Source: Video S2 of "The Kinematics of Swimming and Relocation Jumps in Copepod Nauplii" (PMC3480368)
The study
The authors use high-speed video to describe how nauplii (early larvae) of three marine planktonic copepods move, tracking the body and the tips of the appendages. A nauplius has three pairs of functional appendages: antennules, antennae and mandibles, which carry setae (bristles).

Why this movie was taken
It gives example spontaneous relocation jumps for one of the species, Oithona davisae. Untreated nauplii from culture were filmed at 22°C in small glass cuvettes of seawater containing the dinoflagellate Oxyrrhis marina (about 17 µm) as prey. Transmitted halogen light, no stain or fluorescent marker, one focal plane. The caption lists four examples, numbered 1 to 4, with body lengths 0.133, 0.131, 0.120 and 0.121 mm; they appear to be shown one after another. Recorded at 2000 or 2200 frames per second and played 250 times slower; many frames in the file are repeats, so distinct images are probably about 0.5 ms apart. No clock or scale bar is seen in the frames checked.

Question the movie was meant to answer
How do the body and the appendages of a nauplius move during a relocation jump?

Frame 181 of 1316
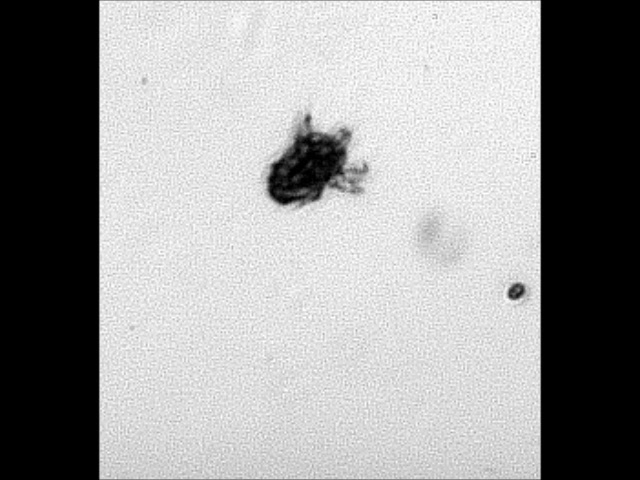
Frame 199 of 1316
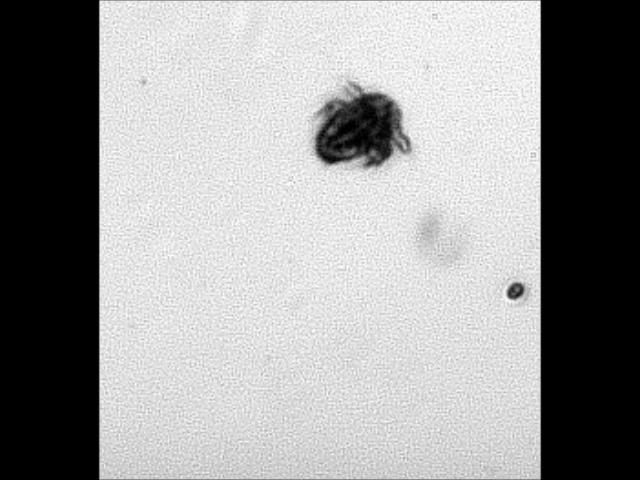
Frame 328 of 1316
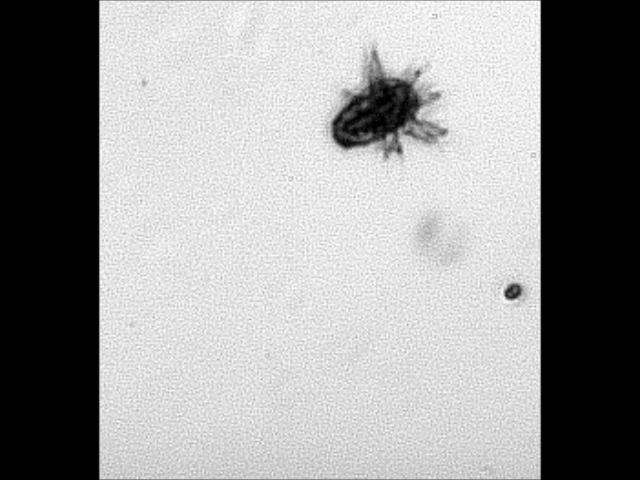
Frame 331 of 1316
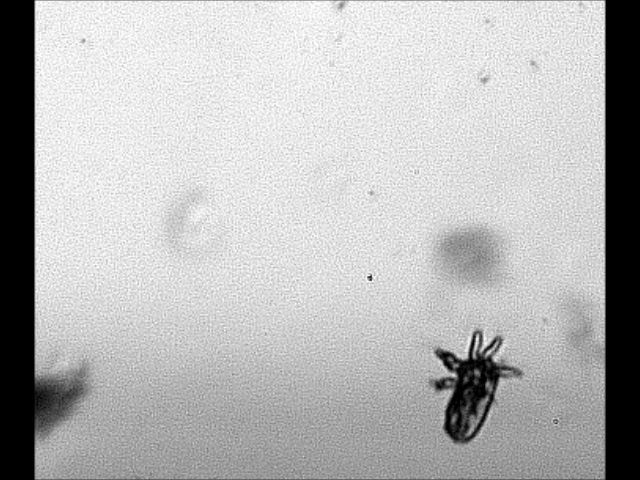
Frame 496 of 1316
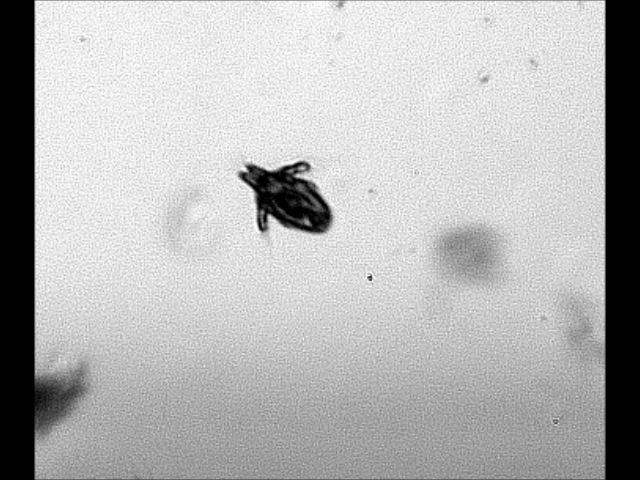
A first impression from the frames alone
A jump opens with a one-sided stroke that turns the animal almost in place. Seen: the right antenna and antennule sweep back while the left limbs stay extended. The heading swings about 40 degrees to the left and net travel is only about a tenth of a length, before the strokes become bilateral. The other three larvae do not show so clear a one-sided opening. Established: this species opens about half of its prey attacks with an asymmetrical turning stroke (PMC3483301). Inference: the left and right limb motor circuits can be uncoupled for a single cycle, and the same steering move serves relocation without a visible target. Whether it is triggered by prey, by the dark object nearby or at random is unknown.

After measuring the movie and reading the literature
Larva turns with one-sided stroke before jumping
One of the four copepod larvae starts its jump by rowing with the limbs of one side only, turning about 45 degrees almost on the spot in about 5 milliseconds; the authors already describe, count and measure this move.

What cannot be tested comes first: one camera and one such turn in this species leave roll, trigger, turn direction and neural control open. What can be seen is clear, and the source paper already reports it.

In 1 of 4 Oithona davisae larvae the jump opens one-sidedly. Larva 2 hangs still, with heading jitter of about 0.25 degrees, until its right antenna and then its right antennule sweep back. The left antennule, antenna and mandible make no power stroke. Over frames 346-376 the body axis swings 42-45 degrees to the left, while the centroid moves at most 0.16 body lengths and ends 0.10 lengths from its start. The limbs then fold forward, and bilateral strokes carry the animal more than a length. Assuming a 30 fps file slowed 250-fold, the turn lasts 4 to 5.2 ms.

One detail needs correcting. The left limbs stay extended but rotate forward relative to the body by 18-21 degrees while the body turns 24. Whether muscle or water drag does this is untested.

Larvae 1, 3 and 4 open with both sides stroking, by eye. In Video S1, 2 of 2 Temora longicornis clips open with the one-sided turn. In Video S3, 0 of 4 Acartia tonsa clips do. Acartia clip 1 still turns about 28 degrees, but while travelling 0.44 lengths.

Against the reading, the projected body shortens during the turn, which allows some pitch. Later bilateral strokes shorten it as much, and all three left limbs remain visible through most of the turn, so a disguised bilateral stroke is unlikely. Repeated frames were removed.

The source paper says T. longicornis and O. davisae, but not A. tonsa, may make an initial turn by a backward stroke on one side with countermovement of the opposite appendages, followed by a common recovery stroke. Table 1 gives 26% of O. davisae jumps, 5.1 +/- 0.9 ms and 49.2 +/- 8.9 degrees. The values here agree. Figures 2-6 do not plot left against right. The companion paper describes an asymmetric opening in half of prey attacks, and a model treats turning by asymmetric strokes.

So a steering stroke in relocation jumps is established. Uncoupled left and right motor circuits remain an inference, and 'one side silent' is too simple because of the countermovement. Verdict: observation confirmed, already in the source paper, low interest.

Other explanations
1. Roll or pitch makes a bilateral stroke look one-sided. For: projected length drops from 108 to 93 px during the turn. Against: similar shortening occurs in later bilateral strokes (to 85-94 px), so it is not special to the turn; the three left limbs stay in view and extended through frame 367-370; the heading change persists. Not fully excluded without a second camera. About 2%.

2. Passive turning by flow or drift. Against: heading is still (0.25 deg SD) until the right limbs start, and the nearby particle in a check shows no visible movement. Below 1%.

3. Splice or repeated frames. Repeats are present but were removed; the sequence is continuous. Below 1%.

4. A prey attack or avoidance of the blurred dark object instead of a spontaneous jump. For: particles and a dark object are in the field. Against: no target cell is seen and the authors present it as a relocation jump. Not testable with one event; about 5-10%. It would not change the mechanics, so it is not exclusive of the main explanation.

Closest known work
PMC3480368 (source, opened): same move, species and movie, with frequency, duration and angle. Nothing of substance is left as new; motor circuits, trigger and turn direction are not addressed in the passages read.

PMC3483301 (opened by search terms): companion prey-capture paper; in half of attacks nauplii first make a lateral turn with an asymmetrical power stroke. Same manoeuvre, aimed at prey.

PMC8268059 (opened by search terms): two-legged nauplius model in which left/right symmetry must be broken to rotate, with strokes giving net rotation without net displacement. Theory only; it cites earlier high-speed video of yaw, pitch and roll in copepod larvae (its ref. 19, not opened).

PMC7671147 (not opened; abstract opening only): barnacle nauplius kinematics.

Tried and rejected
Ellipse-fit headings for larvae 1 and 3 jumped by tens of degrees as limbs merged with the body, so those clips were judged by eye. Automatic tracking of Video S1 clip 1 failed twice. The first tracking of Video S3 failed; a second, cropped run worked for clips 1 and 3, while clips 2 and 4 are by eye. Automatic antennule picks were wrong in some frames. A link to prey or the dark object was not testable with one turn. Roll and pitch cannot be excluded numerically from a single view.

